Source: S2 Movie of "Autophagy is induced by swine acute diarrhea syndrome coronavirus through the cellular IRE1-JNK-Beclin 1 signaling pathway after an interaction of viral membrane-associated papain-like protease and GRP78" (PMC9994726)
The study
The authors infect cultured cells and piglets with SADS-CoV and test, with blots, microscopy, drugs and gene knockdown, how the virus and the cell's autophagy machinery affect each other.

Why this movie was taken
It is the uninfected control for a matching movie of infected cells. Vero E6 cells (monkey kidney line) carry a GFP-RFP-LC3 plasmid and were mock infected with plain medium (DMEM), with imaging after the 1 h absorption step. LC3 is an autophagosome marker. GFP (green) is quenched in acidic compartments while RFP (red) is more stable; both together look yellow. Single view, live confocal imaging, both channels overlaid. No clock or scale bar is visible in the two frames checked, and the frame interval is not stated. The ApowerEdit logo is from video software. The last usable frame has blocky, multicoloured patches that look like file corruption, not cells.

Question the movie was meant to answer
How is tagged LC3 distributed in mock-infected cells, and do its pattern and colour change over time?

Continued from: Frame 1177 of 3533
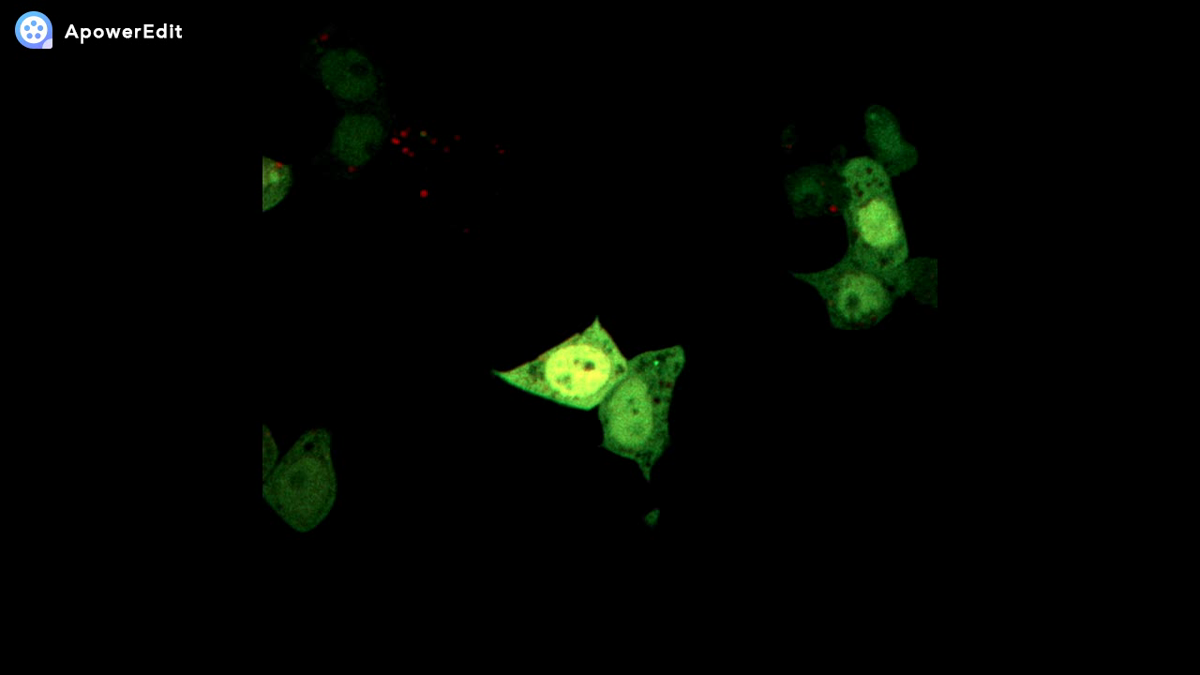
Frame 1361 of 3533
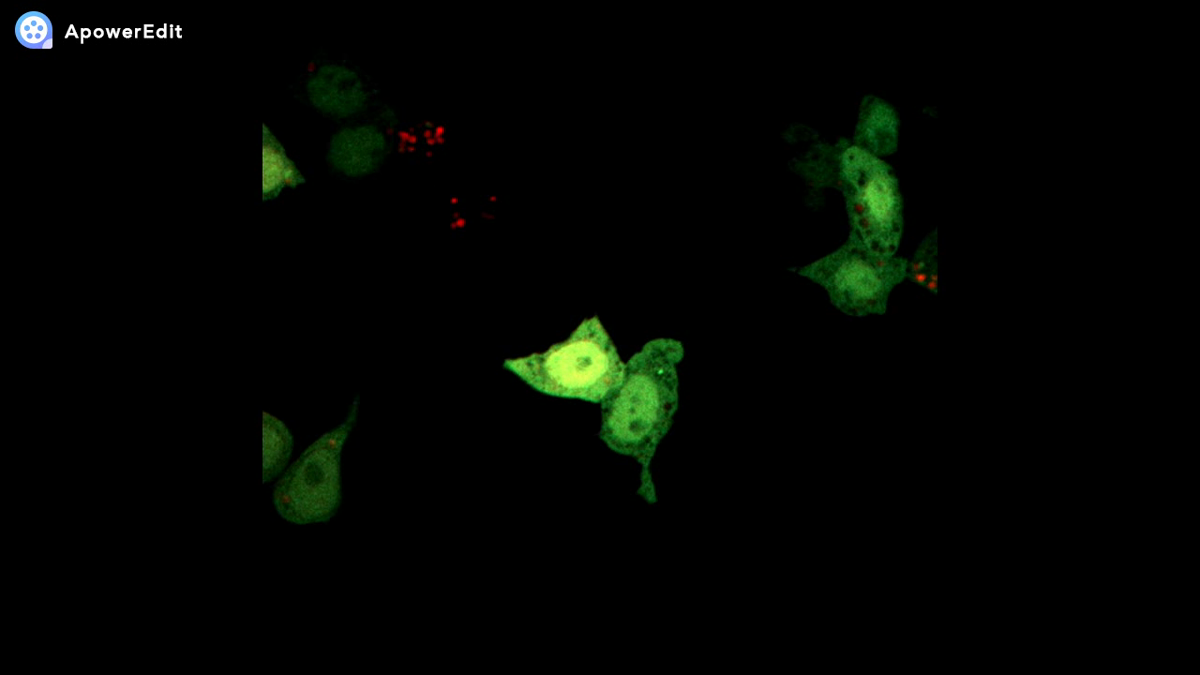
RFP-dominant bodies increase in some cells while the central pair stays near its earlier level. The specks near the faint upper pair roughly double their RFP, with GFP still low, and end as two brighter clusters: the clearest sustained accumulation so far. The dim cell at the edge beside the lower newly expressing cell shows a few bodies repeatedly, then a bright cluster at the end, and the lower edge cell gains small RFP-bearing spots. In the upper newly expressing cell, bodies gather beside the nucleus late, some apparently filling vacuoles. These are probably acidified autolysosomes; slow retention of degradation-resistant RFP, or movement into the thin section, could explain them as well as higher flux. In the brightest cell, similar bodies appear at different sites and are sparse again by the end.

The diffuse pool fades in both newly expressing cells, especially the upper one late, so spots stand out more against it. Bleaching, falling expression or focus may be responsible. The neighbour's bright punctum vanishes and returns only at the end, without visible acidification; small GFP-bearing puncta flash in the newly expressing cells.

The neighbour's process rejoins its isolated tip midway and stays continuous, so a thread too thin or out of focus probably linked them. The lower edge cell sends out a long tapered process at the end, while the dim pair's left cell becomes ragged and fainter.

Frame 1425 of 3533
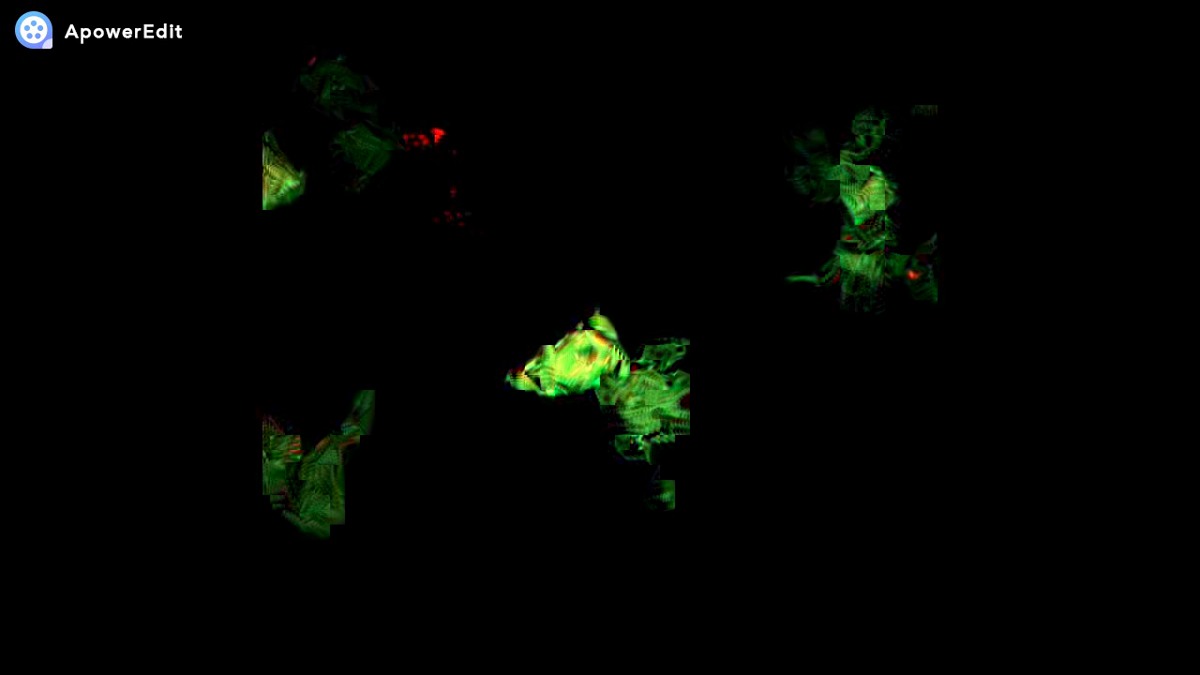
Basal autophagy stays low while the image remains readable. RFP-dominant bodies, probably autolysosomes, appear in the brightest cell first at its junction with the neighbour and later along its lower edge. The upper newly expressing cell keeps at least one beside its nucleus, so this compartment outlasts single views. The dim edge cell's bright cluster fades within a few views, favouring movement through the thin section over a sustained rise in flux. The neighbour's GFP-dominant punctum persists briefly, then vanishes without visible acidification. A similar dot flashes in the lower edge cell's process, perhaps a new autophagosome, before that process shortens to a blunt end.

In the last two views every cell breaks at once into streaked, straight-edged blocks. This is file corruption, not blebbing, death or LC3 recruitment, so its bright streaks and RFP fringes cannot be read as puncta. The intact cells just before it give no sign of collapse, and the cells' current state is unknown.

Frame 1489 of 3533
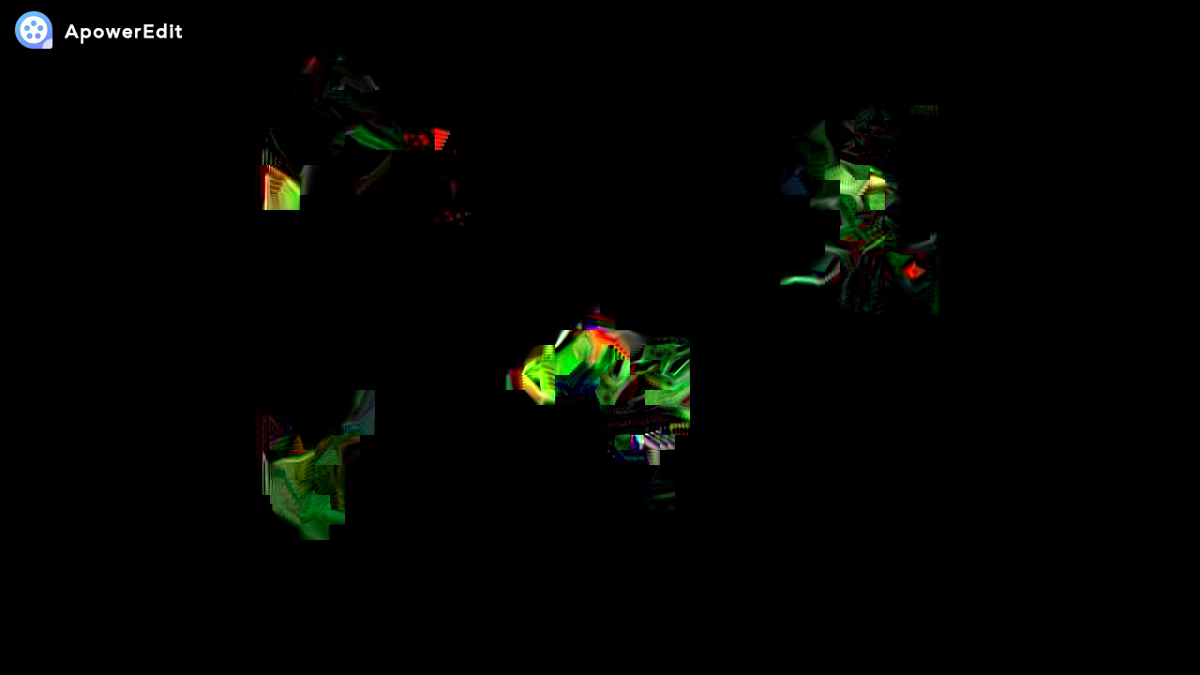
The cells' behaviour cannot be read over this interval, because the file corruption continues and deepens in every view. The brightest cell seems to gain a broad RFP-rich band while losing its lower side, which could be mistaken for autolysosome accumulation or cell collapse. However, the change builds up inside fixed, straight-edged blocks and comes with white and blue patches that a GFP-RFP overlay should not produce, while distant cells smear in the same way. The RFP patches beside the faint upper pair and at the dim edge cell stay where RFP-bearing compartments were seen before, but they are probably leftover image data stretched by decoding, so they show neither persistence nor growth of autolysosomes.

The evidence for this control therefore ends with the last intact views: mostly diffuse LC3, a small and changeable set of RFP-dominant bodies in the central cells, and one group of specks beside the faint upper pair that had steadily turned RFP-dominant and brighter. Whether either continued is unknown.

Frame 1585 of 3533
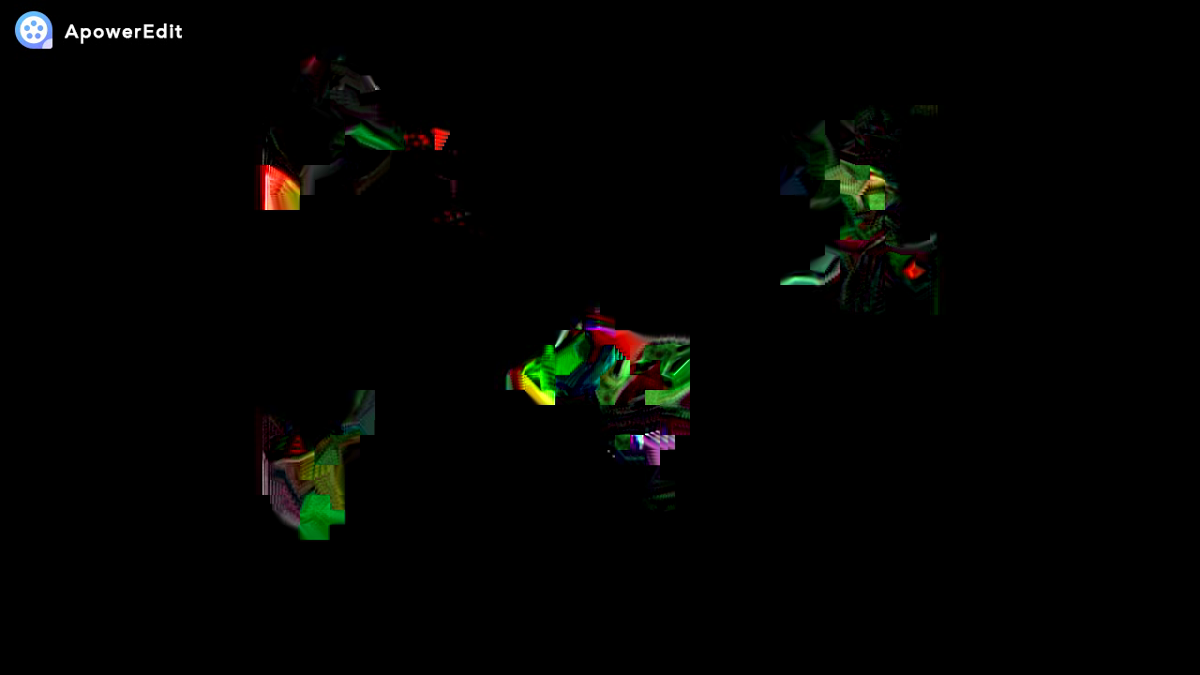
The cells' autophagy still cannot be read, because the file corruption continues without a single intact view. The most misleading change is at the upper edge cell, where mixed GFP-RFP signal drifts steadily toward RFP alone, just as it would if LC3 entered acidic autolysosomes and GFP were quenched. However, the drift stays inside one straight-edged block. In the lower edge cell, one part turns magenta while an adjoining square becomes more strongly GFP-like. Acidification would not follow such borders, and GFP and RFP alone should not give magenta, so accumulating decoding errors are the likelier cause. The RFP band widening over the brightest cell has the same explanation.

The overall outlines hardly move, although these cells kept changing shape while the image was intact. That probably means old image data are being reused, and it is not evidence that the cells stopped moving or died. The earlier baseline of low, fluctuating autophagy is neither supported nor weakened.

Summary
Tagged LC3 starts as a soluble pool. From other work, autophagy lipidates it onto autophagosomes, which carry both signals until lysosomal acid quenches GFP and leaves RFP. In the central mock-infected Vero E6 cells this pathway stayed at a low, fluctuating level. At frame 1, LC3 was mostly diffuse in cytoplasm and nucleus. The brightest cell's nuclear RFP rose from about equal to its cytoplasm (frame 65) to about twice it (frame 397 to 907). Two cells below the dim pair began to show reporter by frame 217; their cytoplasm filled first, then their nuclei, and the signal levelled off near frame 600. RFP-dominant bodies, probably autolysosomes, came and went in the brightest cell (frames 313, 857). In contrast, one group of specks beside the faint upper pair turned steadily from mostly GFP to almost all RFP and grew more than 100-fold in RFP. Late on, diffuse signal faded in the neighbour and the newly expressing cells. Cells stayed motile, and the neighbour's process thinned, appeared to break, then rejoined its tip. File corruption starts just after frame 1405 and lasts to the end of the 3533-frame file.

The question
The movie answers it partly. Tagged LC3 is mainly diffuse, often strongest in the nucleus, with few puncta (frames 1, 313, 857, 1361). The pattern changes locally: RFP-dominant bodies fluctuate in the central cells without a lasting rise, become clearer in edge cells by frame 1361, and accumulate throughout in the speck group. A bright punctum recurs in the neighbour; it carries both signals in nearly the cell's own proportion and moves, but never turns RFP-only. Because RFP resists lysosomal breakdown and builds up under basal conditions [PMC9385206], the accumulation need not mean higher flux, which was not measured. Diffuse colour also shifts through expression, RFP maturation and a display that hides weak RFP, so GFP-looking dim cells are not evidence of low acidity. The matching infected movie is also corrupted, from about frame 965 of 2115, and has a different colour balance, so the two cannot be compared by colour alone.

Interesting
First, the speck group beside the faint upper pair (frames 217, 513, 857, 1361) shows RFP rising from about 0.3 to 0.95 of its signal, with no visible cytoplasm around it later. It may be autolysosomes of a very dim cell collecting stable RFP, or ingested debris; high confidence in the shift, low to moderate in the cause. A membrane dye, LAMP1 labelling and bafilomycin, which should restore GFP in acidic compartments, would distinguish these.

Second, LC3 becomes nuclear-enriched in the brightest cell between frames 1 and about 400. Soluble tandem-tagged LC3 is about 1.8-fold nuclear in COS-7 cells, without needing lipidation [PMC2843706], so this may be the ordinary steady state; overexpression or a changed optical section could add to it; moderate confidence. Z-stacks, endogenous LC3 staining and a GFP-RFP control lacking LC3 would test it.

Third, RFP appears after GFP in newly expressing cells, nuclei included (frames 313 to 513), and in an edge cell RFP keeps rising after GFP levels off (frames 745 to 1001). Part of this is the display's black level for RFP, but the edge cell suggests a real lag; moderate confidence. Expression age and brightness may therefore bias the colour ratio used to judge flux. Raw unclipped intensities and an inducible reporter would test it.

